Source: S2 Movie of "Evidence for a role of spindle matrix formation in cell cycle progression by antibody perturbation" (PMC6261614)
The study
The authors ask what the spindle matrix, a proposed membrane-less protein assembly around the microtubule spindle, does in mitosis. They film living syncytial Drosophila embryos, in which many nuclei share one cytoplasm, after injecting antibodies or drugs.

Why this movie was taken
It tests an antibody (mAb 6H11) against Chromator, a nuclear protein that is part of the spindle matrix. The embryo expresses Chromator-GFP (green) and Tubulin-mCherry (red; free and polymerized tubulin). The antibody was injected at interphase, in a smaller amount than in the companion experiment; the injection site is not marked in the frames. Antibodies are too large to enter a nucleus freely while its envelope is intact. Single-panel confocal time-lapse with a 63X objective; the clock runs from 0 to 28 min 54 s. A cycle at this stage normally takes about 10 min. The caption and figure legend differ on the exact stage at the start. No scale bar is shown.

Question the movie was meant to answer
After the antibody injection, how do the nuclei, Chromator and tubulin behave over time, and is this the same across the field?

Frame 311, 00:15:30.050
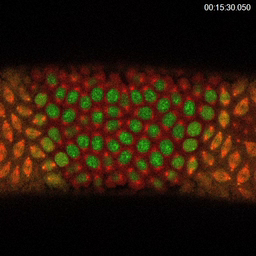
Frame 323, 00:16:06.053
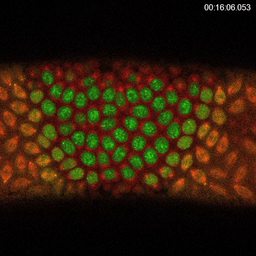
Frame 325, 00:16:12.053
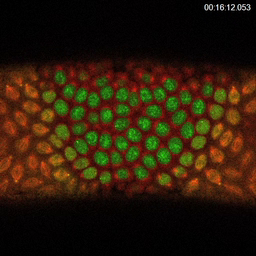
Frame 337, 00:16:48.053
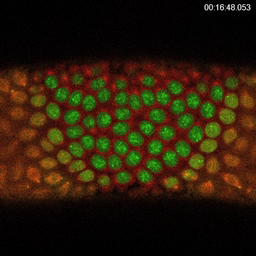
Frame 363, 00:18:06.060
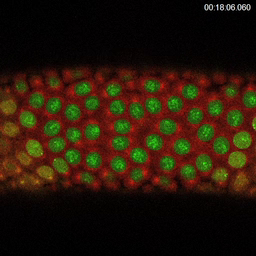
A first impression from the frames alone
Border nuclei admit tubulin and then exclude it again without dividing. Seen: these nuclei take up diffuse tubulin, keep a sharp Chromator-GFP outline, form no clear spindle, swell, and by about 19:00 hold less tubulin than the cytoplasm. The same course appears on both sides. Inference: a partial, reversible opening of the envelope, or switching of pore transport, without commitment to mitosis. Tubulin can enter here without being strongly concentrated, which is the state most relevant to the matrix hypothesis. Incomplete opening could produce the same result.

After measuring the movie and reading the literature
Border nuclei let tubulin in, then lose it
In a fly embryo with a local antibody block, four of four tracked nuclei between the blocked centre and the dividing surroundings gained tubulin as their neighbours divided, showed no visible spindle, did not divide in the movie, and became tubulin-poor again over the next minutes.

Whether the envelope opens in these nuclei was not tested: no lamin, dextran or z-stack exists for this embryo. What follows concerns tubulin only.

The embryo is blocked near the injection site, so a row of nuclei lies between arrested and dividing territory. The first reader said they admit tubulin, form no clear spindle, swell, and exclude tubulin again. Four nuclei, two per side, could be followed throughout, and all four do so. Their tubulin ratio to cytoplasm rises from about 0.55 to 0.87-1.36 at about 16:24-17:00, is 0.65-0.87 by 18:54, and ends near 0.5. Three of four exceed cytoplasm. None of ten equally green central nuclei shows the rise, which rules out bleed-through and makes focus unlikely. No spindle is visible. Swelling beyond the central nuclei is clear in two of four.

The fall is mixed. At first, cytoplasmic tubulin recovers while nuclear signal stays roughly flat in three nuclei. Later, nuclear signal drops, partly by dilution as nuclei grow; total signal falls about 2-6 fold from frame 360 but only 1.3-4 fold from frame 335. Active exclusion is therefore not shown.

A second embryo gives weaker support. In the Ran-Venus movie, three border nuclei reverse a falling trend, from about 0.88 to 0.96-1.01, then fall to about 0.61, with the Ran rim kept though weaker than inside. They had already read 0.92-0.98 earlier, so the rise is relative to their neighbours. In the Megator movie, three corner nuclei hold more tubulin than others, but the fall was not tracked, and their flat Megator rims match values in tubulin-poor nuclei near a focus shift. The control embryo divides across the field.

The best reading is partial, abortive mitotic entry; full breakdown with re-formation, or altered pore transport, remain open. Antibody dose and kinase activity are inferred. The statement that tubulin is not strongly concentrated is also unproven: with an assumed background, three peaks are about 1.3-2 fold over cytoplasm, like the 1.6 fold reported for free tubulin in colchicine. Chromator also remains in these nuclei, so they are no clean test of the matrix idea.

The paper describes only arrest before breakdown or normal division. Fig 1C shows the edge nuclei without comment. Limited title-and-abstract searches found no report of this case; semi-closed mitosis elsewhere is a related kind. What is new is an intermediate, reversible class in four nuclei.

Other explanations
1. Full envelope breakdown and re-formation around undivided chromatin (about 18%). For: 3 of 4 exceed cytoplasm; GFP texture evens out. Against: Chromator-GFP outline kept while mitotic neighbours lose it; Ran rim persists in 3 of 3 measured S11 nuclei. Untested without lamin or large dextran.
2. Altered pore transport or slower export with a closed envelope (about 12%). For: rim persists, slow change. Against: uptake overshoots cytoplasm in 3 of 4 and follows neighbours' mitosis. Not excluded.
3. Spindles or cytoplasm above or below the plane, or focus change (about 7%). For: single plane, field jumps, shared size jump at 335-360, weak S11 rise. Against: the rise begins before the jumps; inner nuclei in the same frames stay dark; both sides show it. No z-stack to settle it.
4. Bleed-through or chroma compression (about 3%). Against: equally green central nuclei stay red-dark, 10 of 10.
Apart from these, the fall may be export, a restored barrier, cytoplasm recovery or dilution; the movie does not separate them fully.

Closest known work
Nearest paper opened besides the source: PMC4114980 (passages). It reports that Chromator binds free tubulin and cites about 1.6-fold free tubulin enrichment in the nuclear space after envelope breakdown under colchicine. Same: tubulin in the nuclear space without a spindle. Differs: drug, Chromator released, no re-exclusion. Left as new: transient uptake and loss in undivided nuclei at the edge of an antibody block.
PMC6261614 (source, opened): same movies, two-state description, no intermediate class.
Abstracts only, not opened: PMC10216430 and PMC8834467 (Dictyostelium semi-closed mitosis, temporary permeability, normal division); PMC7608951 (interphase-arrested Drosophila embryos); PMC11222656 (soluble tubulin in the C. elegans nuclear volume).
The earlier paper cited for the 1.6-fold value (Yao et al., ref 5) was not opened.

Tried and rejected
First linking pass failed at the field jumps; replaced by shift-corrected tracks. Outer-ring tracks after about frame 380 and R43 near 437 rejected for identity swaps or edge clipping. Pure dilution: not enough from frame 360, nearly enough from 335 in two nuclei. Bleed-through rejected; focus made unlikely, not excluded. S4 re-exclusion could not be tracked past about frames 154-158. Megator rim loss not accepted, because tubulin-poor nuclei gave equal values at frames 136-140. S1 and S8 cannot test tubulin. Twelve of 17 other movies were not opened (limit five). An earlier draft overstated the S11 repeat and miscounted the unopened movies; both are corrected.

